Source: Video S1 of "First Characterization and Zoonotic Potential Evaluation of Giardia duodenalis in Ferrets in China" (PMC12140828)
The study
The authors work with Giardia duodenalis, a flagellated intestinal parasite, from a pet ferret with diarrhoea. They pass it through gerbils to isolate it, then study its form, genome and effects on the host, and survey ferret faeces.

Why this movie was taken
It belongs to the isolation step. Four-week-old female gerbils were gavaged with 10,000 purified cysts from the ferret. After euthanasia the duodenum was cut into 0.1 cm pieces and pipetted repeatedly in cold PBS with 2% penicillin-streptomycin. The caption calls the sample duodenal lavage fluid and gives trophozoites (the flagellated feeding stage) as the subject. Single panel, apparently transmitted light; no stain or fluorescent marker is mentioned. The frames carry no labels, clock or scale bar; magnification, frame interval and exact day after infection are not stated. The dark masses at the edges and the many small round bodies are not identified by the paper.

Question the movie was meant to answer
What can be seen in the fluid washed from the duodenum, and does anything in it move by itself?

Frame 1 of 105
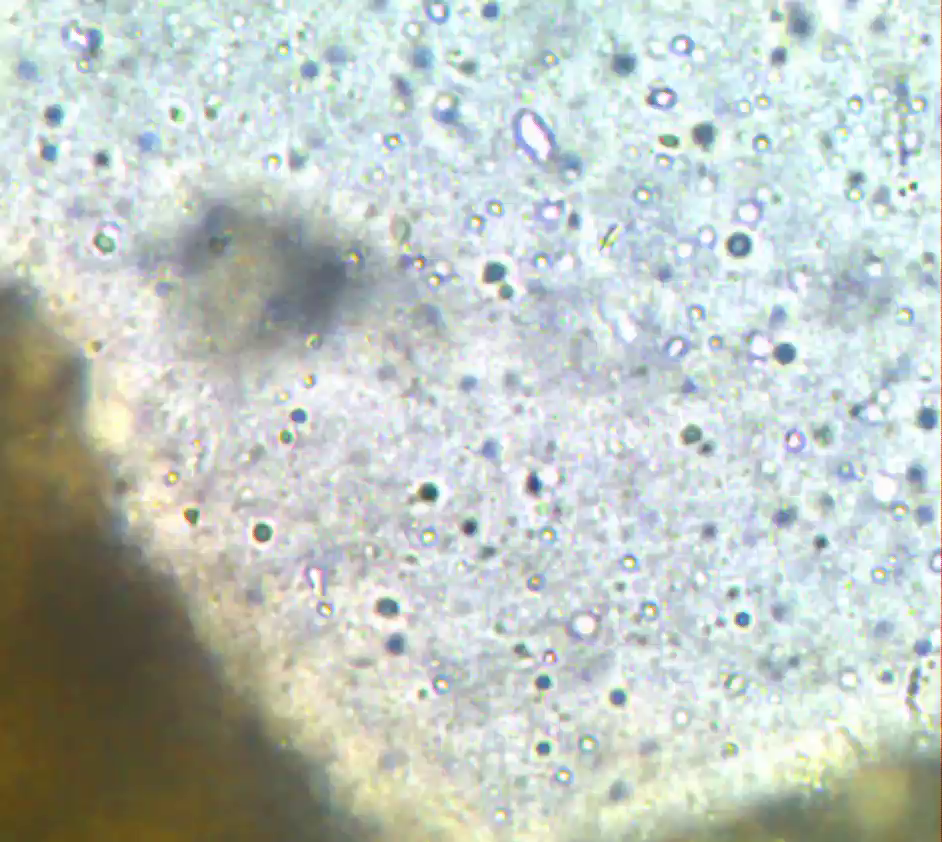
The system is a parasite washed out of its host's gut: *Giardia duodenalis* from a ferret, grown in the duodenum of a gerbil. From other work, swallowed cysts open after passing the stomach, releasing trophozoites that divide in the upper small intestine. Each is a flattened, pear-shaped cell with two nuclei and four pairs of flagella. The flagella drive swimming, and a rigid ventral disc grips the epithelium against the gut's flow. Mincing and pipetting the duodenum in cold PBS should knock trophozoites loose, though chilling also slows flagellar beating, so the test is whether any cell here still propels itself.

The sample is a crude mixture rather than a clean culture. Opaque masses border the fluid and are probably pieces of minced gut wall or clumped contents. Between them lie many small round bodies, perhaps fat droplets, shed host cells, blood cells or yeast; many look dark or bright probably because they sit at different depths. A few elongated bodies stand out, including a large bright-centred oval and a thin sliver that could be a flat cell seen edge-on. No flagella, nuclei or disc are resolved, so none can yet be called a trophozoite, and one frame cannot show motility.

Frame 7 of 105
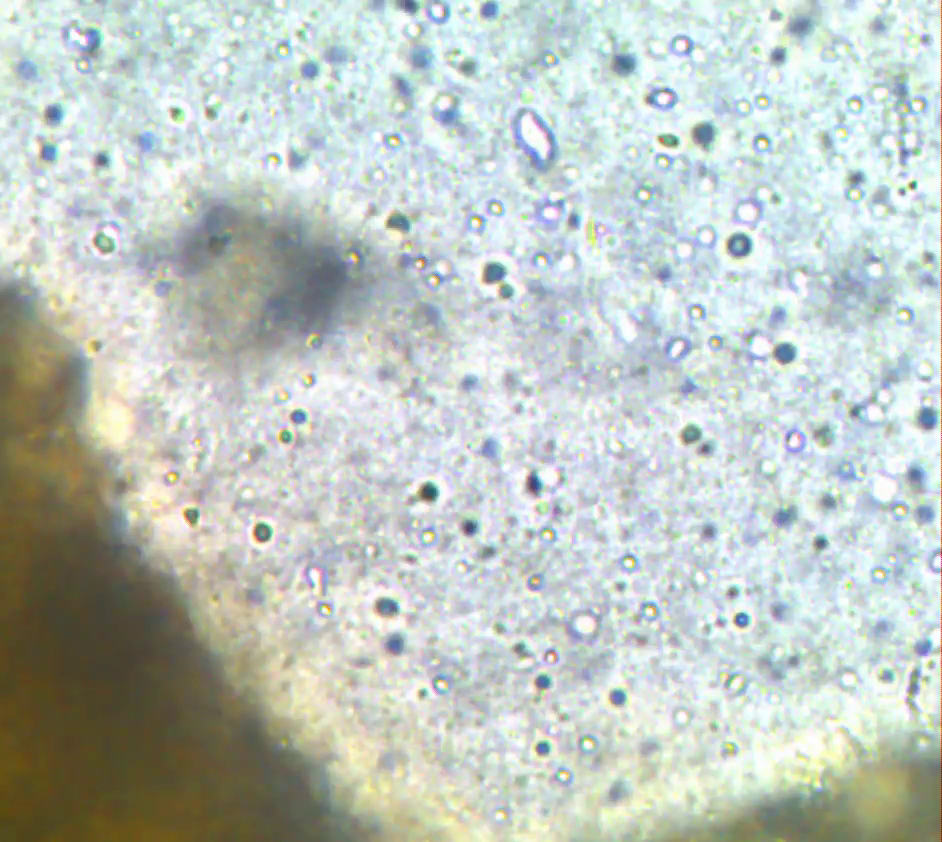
At least four cells are now moving by themselves, most likely with beating flagella. The thin sliver turns through several orientations and shifts a short way toward the dark cloud, fading and brightening as it goes. Beside the cloud, a second cell alternates between a pale oval and a dark, compact wedge while it swims about one body length away and comes partly back. Such changes fit a flattened body rolling between its broad face and its edge, which supports the earlier edge-on reading. A third, blurred body slips from the end of the large oval to beneath it, and a fourth, dark and elongated, enters at the border of the field on the fluid side of the cloud.

Nearly all neighbouring round bodies and the large oval hold position, so fluid flow or stage drift cannot explain this, and Brownian motion should jostle the smaller bodies more. From other work, free *Giardia* trophozoites swim with a rolling, "falling-leaf" tumble. These cells are therefore probably trophozoites, but with disc and flagella unresolved, another gut flagellate of the gerbil remains possible.

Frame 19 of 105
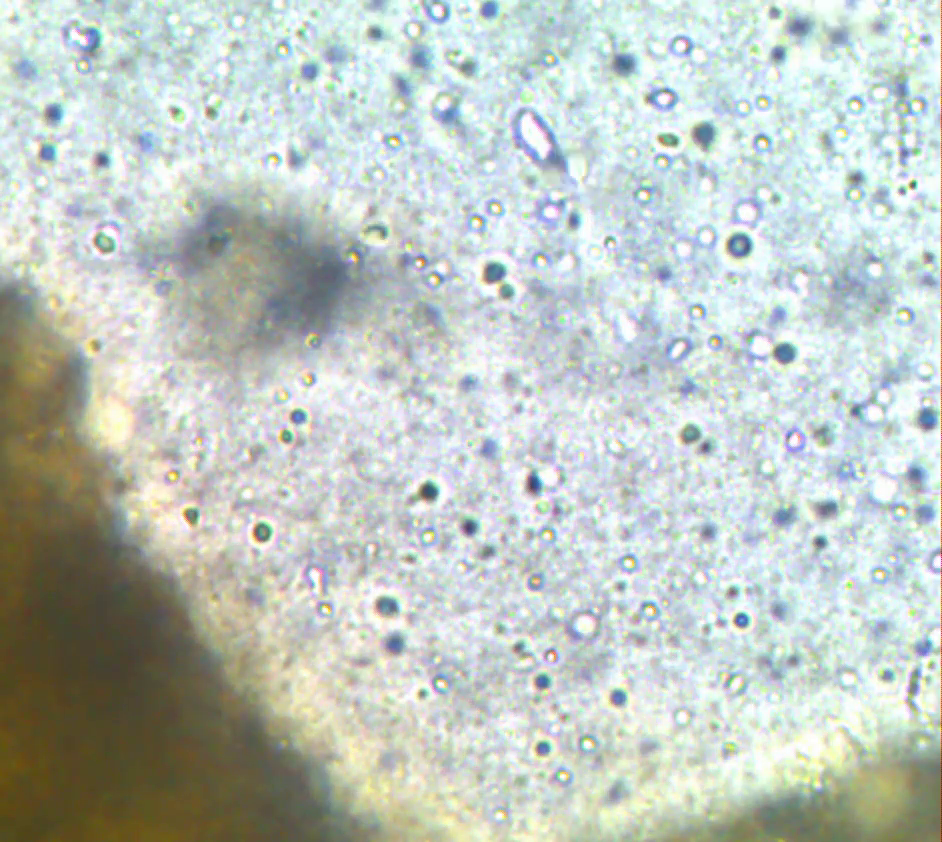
The sliver-shaped cell is swimming along a curved path while rolling, strong evidence for flagellar propulsion. It travels about two body lengths up to the lower end of the large oval, veering first to one side and then back. On the way it turns from a thin line to a broad face, rounded at one end and drawn out to a point at the other, both midway and on reaching the oval. This pear-shaped outline is what a *Giardia* trophozoite should show face-on. Its earlier shift toward the cloud was therefore not a lasting heading.

The cell beside the cloud keeps flipping between dark crescent and pale oval, lingers, then moves somewhat less than one body length toward the cloud. The third body, now darker, works its way around the end of the oval without moving it; whether it touches the oval or lies at another depth is unclear. The fourth swimmer glides in from the border about one body length as a dark bar, then shortens to a compact spot, as if tipping toward or away from the viewer. A fifth, strongly blurred body crosses the fluid far beyond the oval.

Neighbouring bodies stay put while these cells take different directions, which again argues against flow. Disc and flagella remain unresolved, so the identification as trophozoites is still probable.

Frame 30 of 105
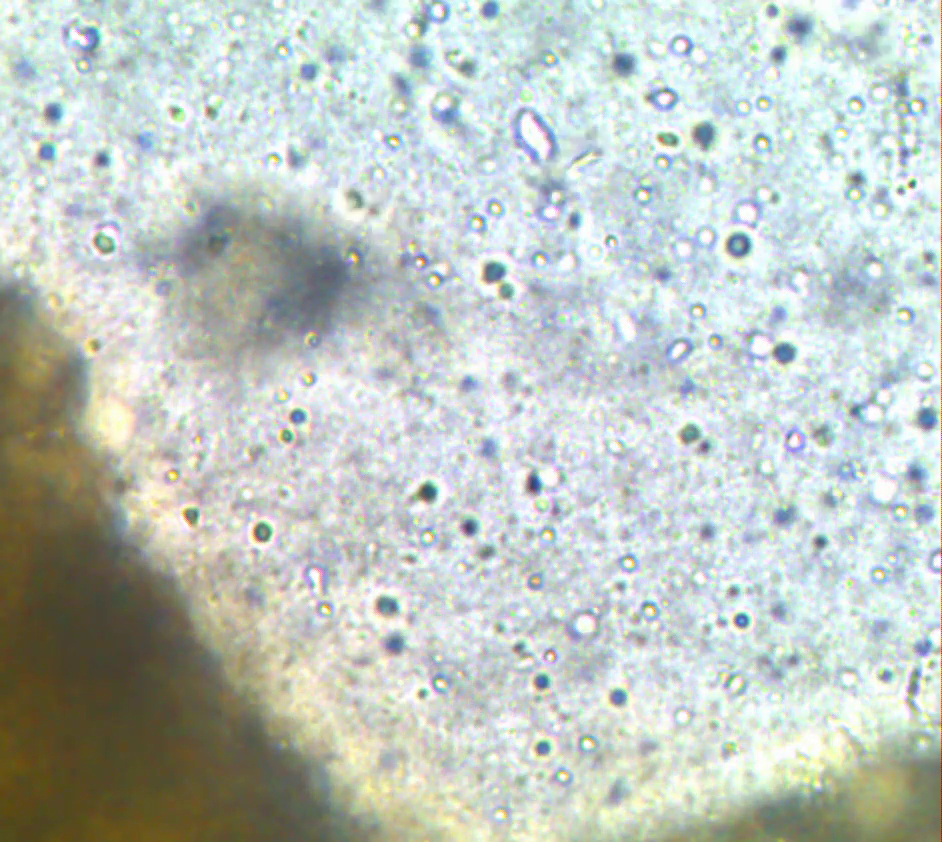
The swimmers keep propelling themselves, but much of the effort goes into rolling and turning. The sliver-shaped cell makes little net progress: it slides a short way along the flank of the large oval, shows a nearly round face, tilts to a narrow oval, then ends as a thin line. That smooth sequence is a clear sign of a thin, flat body, and it fits a trophozoite tumbling in open fluid with nothing for its disc to grip.

The cell beside the cloud first drifts slightly outward, then arcs back over the cloud's edge, moving faster late in the interval and flipping between dark bean and pale crescent. Curved tracks like this probably reflect uneven flagellar thrust on a rolling body. The third body draws away from the oval's end and becomes diffuse, perhaps by changing depth, so it was not fixed to the oval.

The fourth swimmer, near the border, turns back and curls around a small bright round body that stays put. The fifth, far beyond the oval, keeps shifting as a blur. Another blurred body deep in the fluid shrinks from a long bar to a faint compact spot almost in place, as a rocking cell might. Most neighbours stay put. Flagella and disc remain unresolved.

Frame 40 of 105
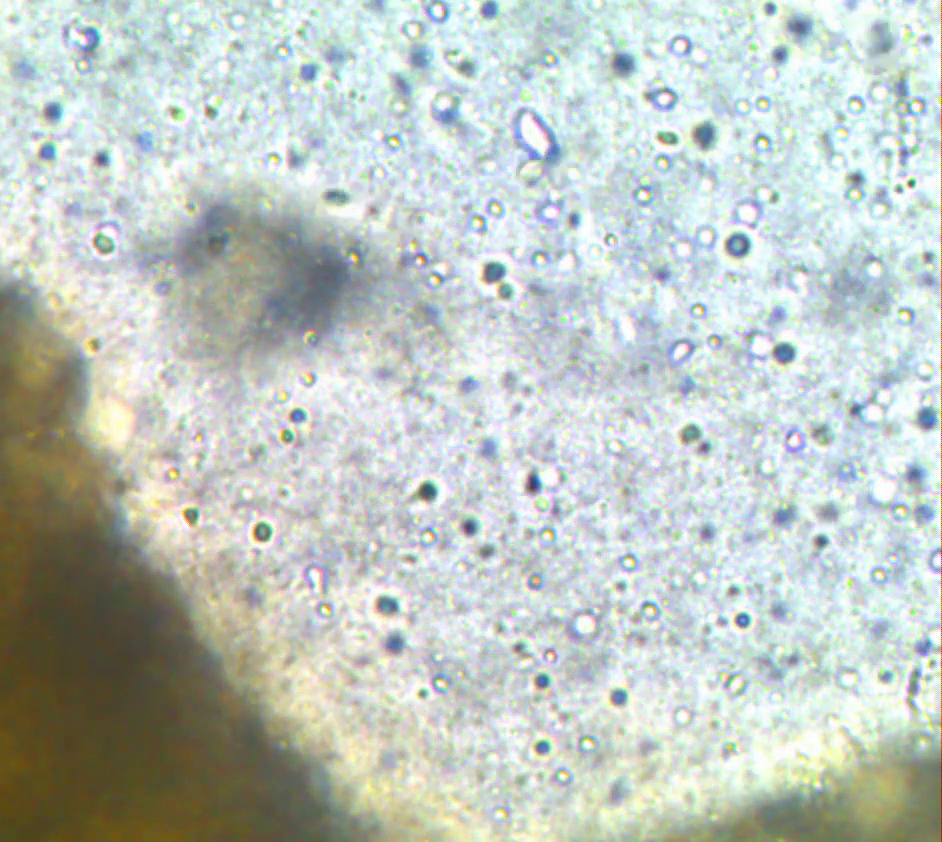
The sliver-shaped cell rolls onto its broad face, which is again wide at one end and tapered at the other, repeating the pear-shaped outline expected of a *Giardia* trophozoite; at this resolution another flagellate is still not excluded. The cell then narrows and swims obliquely around to the lower end of the large oval, passing through a thin crescent before ending as a pale, rounded body. Rolling and forward travel thus occur together, as expected if the flagella turn the flat body while pushing it.

The third body, which had drawn away, first hangs over a small round neighbour, then returns to the oval's tip as the sliver arrives. The two meet closely, but one stays sharp and pale while the other is dark and blurred, so they probably keep their identities and swim at different depths. Neither visibly shifts the oval, so any contact is probably weak or absent.

The cell at the cloud's edge flips between pale and dark while shuttling about half a body length along the edge, back and then on again. Its surroundings hold still, so this back-and-forth is its own. The fourth swimmer leaves across the border, past the bright body it had circled.

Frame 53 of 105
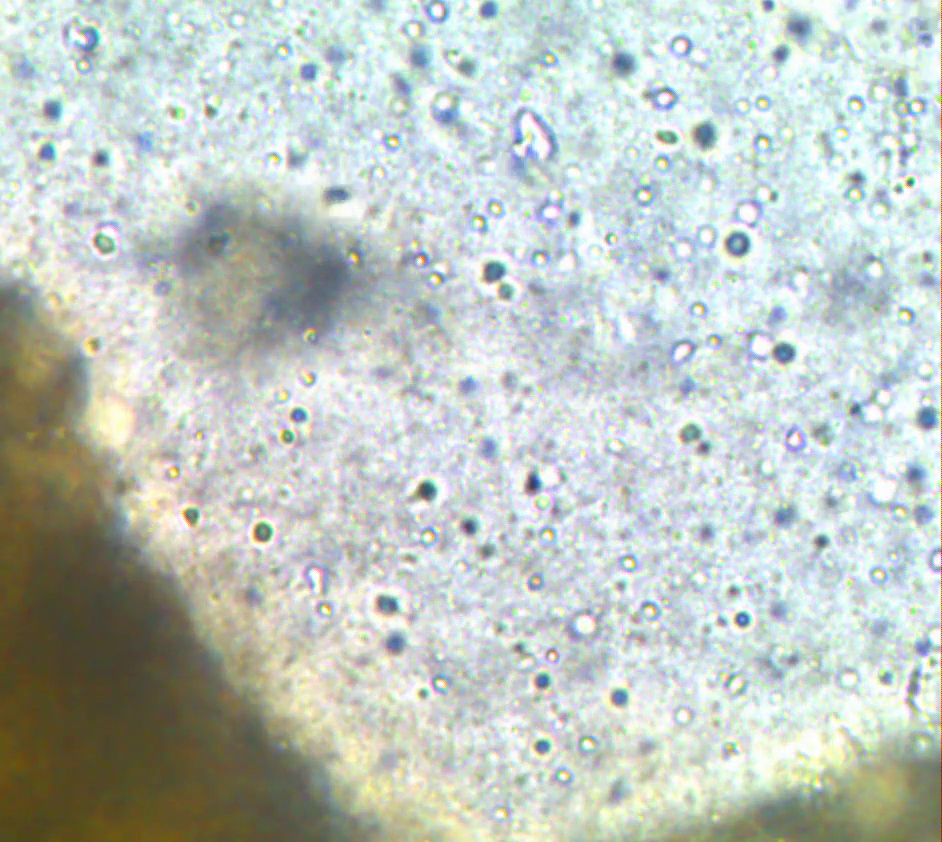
The two swimmers near the large oval keep propelling themselves and converge on it again. The sliver-shaped cell veers slightly away as a thin edge, rolls through a rounded face and a narrow crescent, then returns to the oval's lower end. Meanwhile the blurred third body circles beneath the oval's tip from one side to the other. By the end, a notch interrupts the oval's bright centre, most likely because the sliver now overlaps it above or below; the oval itself stays put. Neither cell settles, so nothing here suggests grip by a ventral disc; low temperature and oxygen are known to make trophozoites let go (PMC3150270). Their repeated returns may reflect tight, curved swimming: on epithelium grown in culture, trophozoites often circle over one small area (PMC8805028).

The cell at the cloud's edge tumbles through dark and pale poses around a small loop, ending almost where it began: sustained motility with almost no net travel. Far beyond the oval, the blurred fifth swimmer moves on about one body length, fading as it passes among round bodies. The rocking body deep in the fluid lengthens and shrinks to a compact spot again without leaving its place. Flagella remain unresolved.

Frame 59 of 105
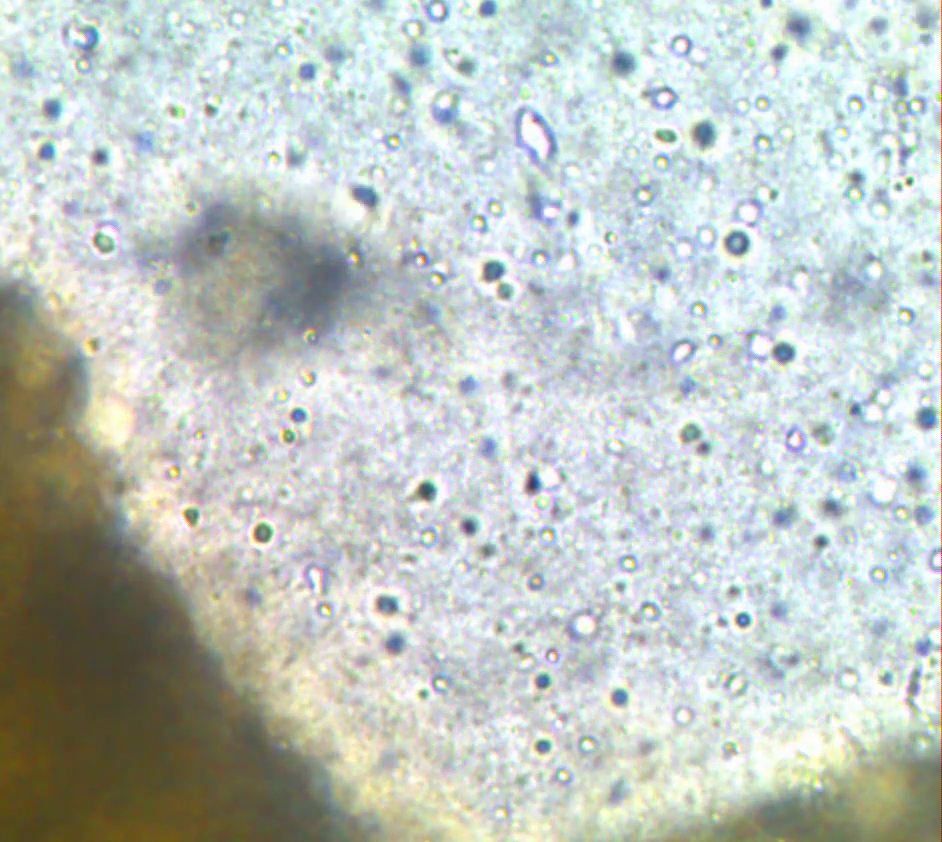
The cell at the cloud's edge now turns steadily instead of flipping. Its long axis swings from lying along the edge, through upright, to leaning the opposite way, while the cell stays dark and shifts about one body length outward along the cloud. A smooth pivot in one direction amid still neighbours suggests sustained, uneven flagellar thrust; Brownian jostling would reverse at random. Its constant darkness suggests that it pivots mostly within the focal plane, with less rolling than before.

Beside the large oval, the notch leaves the bright centre and becomes a thin line hugging the oval's flank on the cloud side, then is gone at the end, so it was a passing swimmer, probably the sliver-shaped cell turned on edge. The blurred third body backs away from the tip, fades, then reappears late as an elongated form beside a small bright neighbour, probably by changing depth or pose. A faint straight line off the oval's tip stays fixed throughout, so it is more likely part of the oval or debris than a swimmer. Neither cell shows lasting attachment, and no flagella are resolved.

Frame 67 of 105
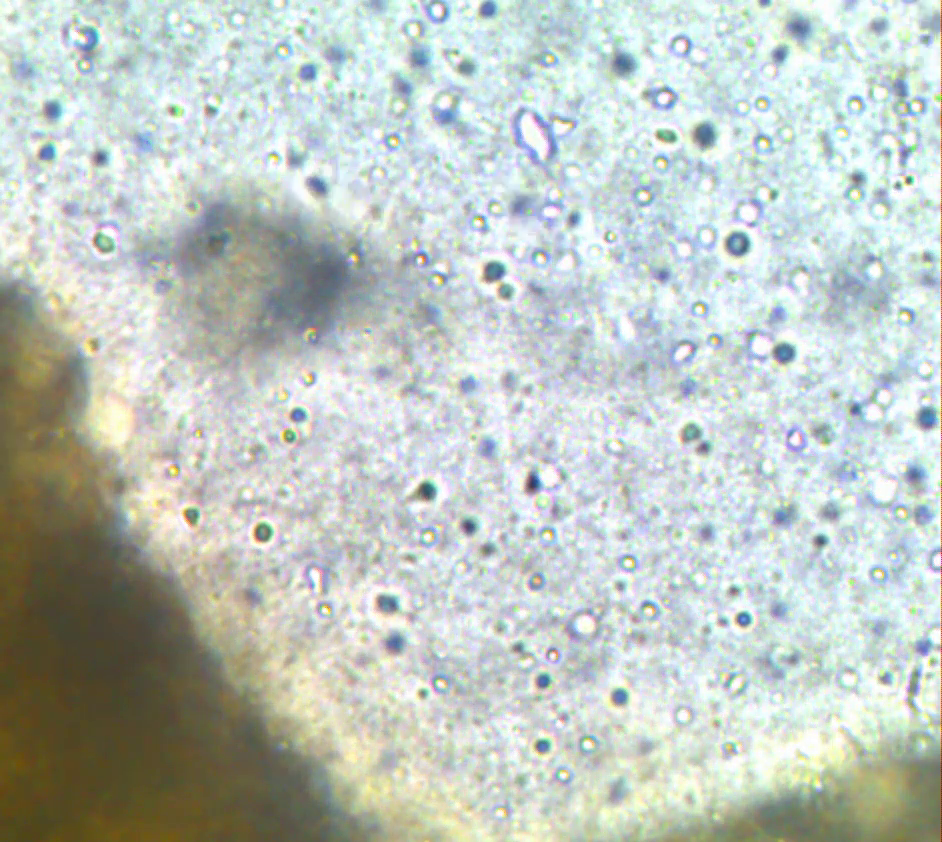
The cell at the cloud's edge changes from turning in place to travelling. It rolls once through a pale, broad pose, darkens again, then glides steadily about one and a half body lengths back along the edge, reversing its earlier outward shift. Late in the run its long axis barely turns, so more of its flagellar thrust is probably going into forward motion.

A swimmer, probably the sliver-shaped cell, crosses the large oval above or below it. A dark bar cuts the oval's bright centre, shifts toward the flank away from the cloud and clears, and a pale, nearly triangular body emerges there. A broad end tapering to a point fits a tilted trophozoite, as in its earlier face-on poses.

The third body briefly overlaps its small bright neighbour, ringing it darkly, then slips off toward the cloud and blurs, probably changing depth. The neighbour stays put, so this was a passing overlap. Flagella and disc remain unresolved.

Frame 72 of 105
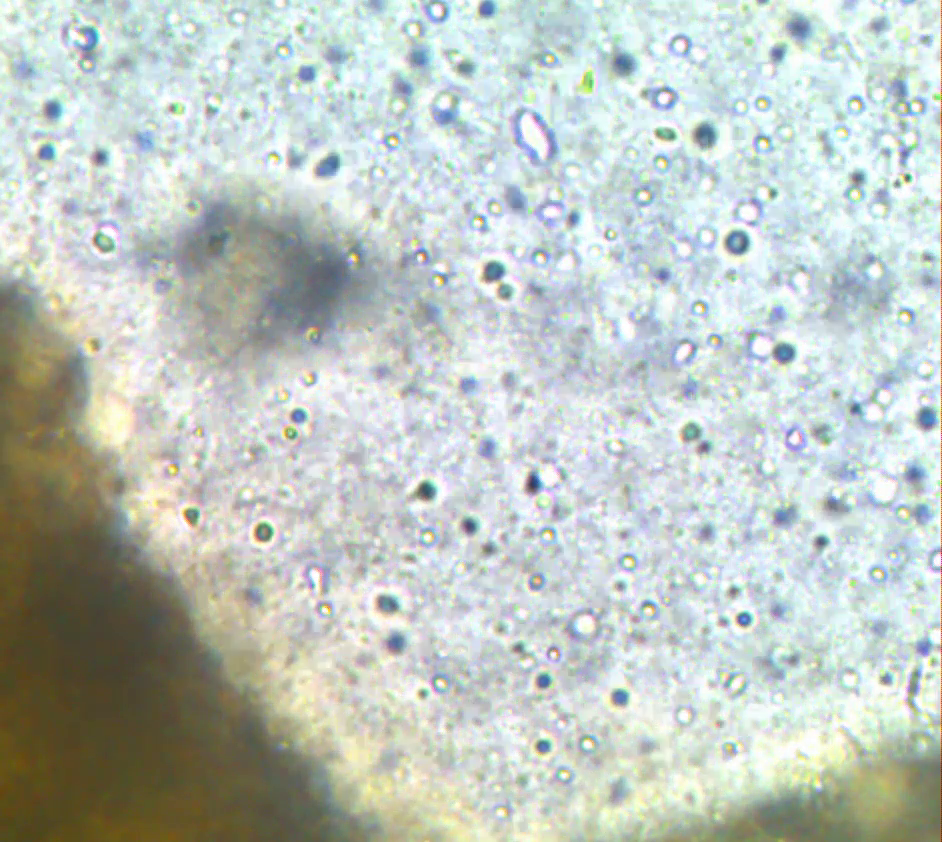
The swimmer that had emerged on the large oval's flank breaks away, showing that it was not held there. It first rolls almost in place, from a pale triangle to a curved crescent, an upright oval and then a narrow half-disc. In the last frame it lies about one and a half body lengths farther out in open fluid as a bright wedge, while the oval stays put. This displacement looks like a dash, but the whole image is redrawn at that step and the other swimmers and even the round bodies jump a little too; some time may be missing, so it cannot be read as a burst of speed. The crescent could be a spoon-shaped body in profile, since *Giardia* trophozoites are hollowed ventrally, but it could also be an optical effect of tilt.

The cell at the cloud's edge swings upright, pales, then darkens with its axis leaning the opposite way, moving almost one body length outward. Its straight glide was therefore brief. The third body fades and returns elongated below the oval, probably after a change in depth or tilt.

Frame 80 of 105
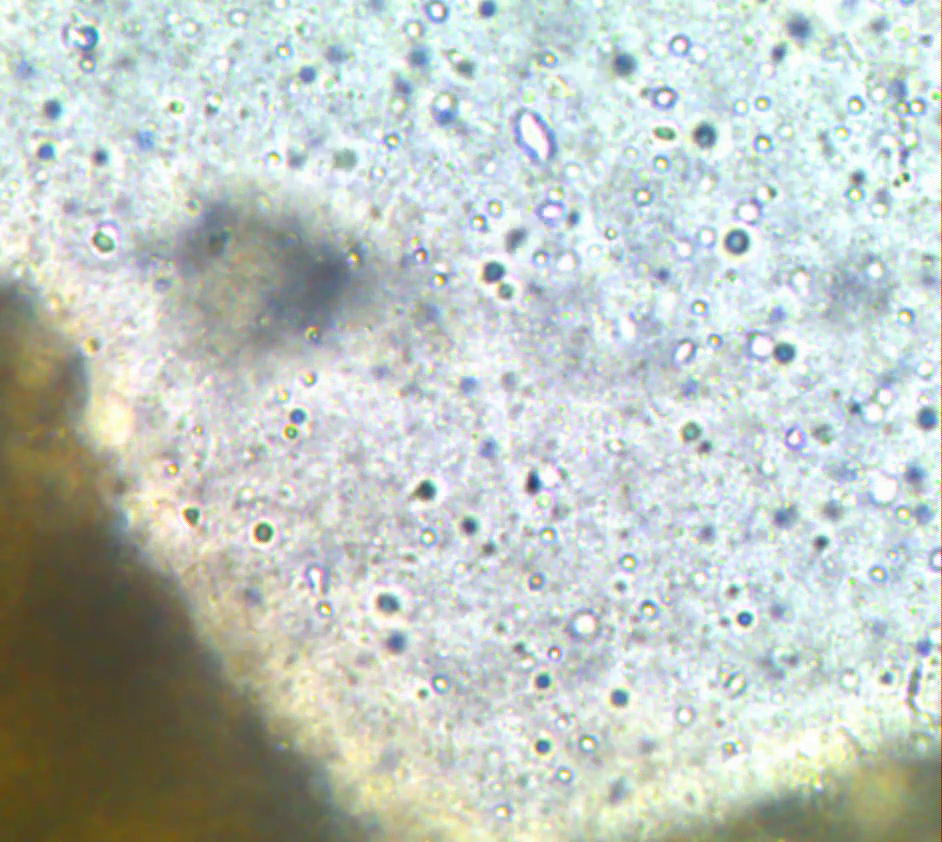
All three tracked swimmers keep moving on their own, each differently. The cell at the cloud's edge swings its long axis through horizontal to the opposite lean as a dark, narrow bar. It then broadens into a pale, rounded face within a few frames, moving less than one body length. A bar giving way to a disc-like face again fits a flat cell turning edge to face, so its flagellar thrust is once more going mainly into rolling.

The third body does the travelling. It compacts beside its small bright neighbour, then lengthens obliquely and moves away from the large oval, a little over one body length overall and faster late. It nears a pair of round bodies that have not moved.

The swimmer out in open fluid turns back: the bright wedge rounds, thins to a line as if seen edge-on, and opens again into a pale, nearly triangular face while moving about one body length back toward the cloud side, above the oval. Rolling and travel occur together here. Flagella and disc remain unresolved.

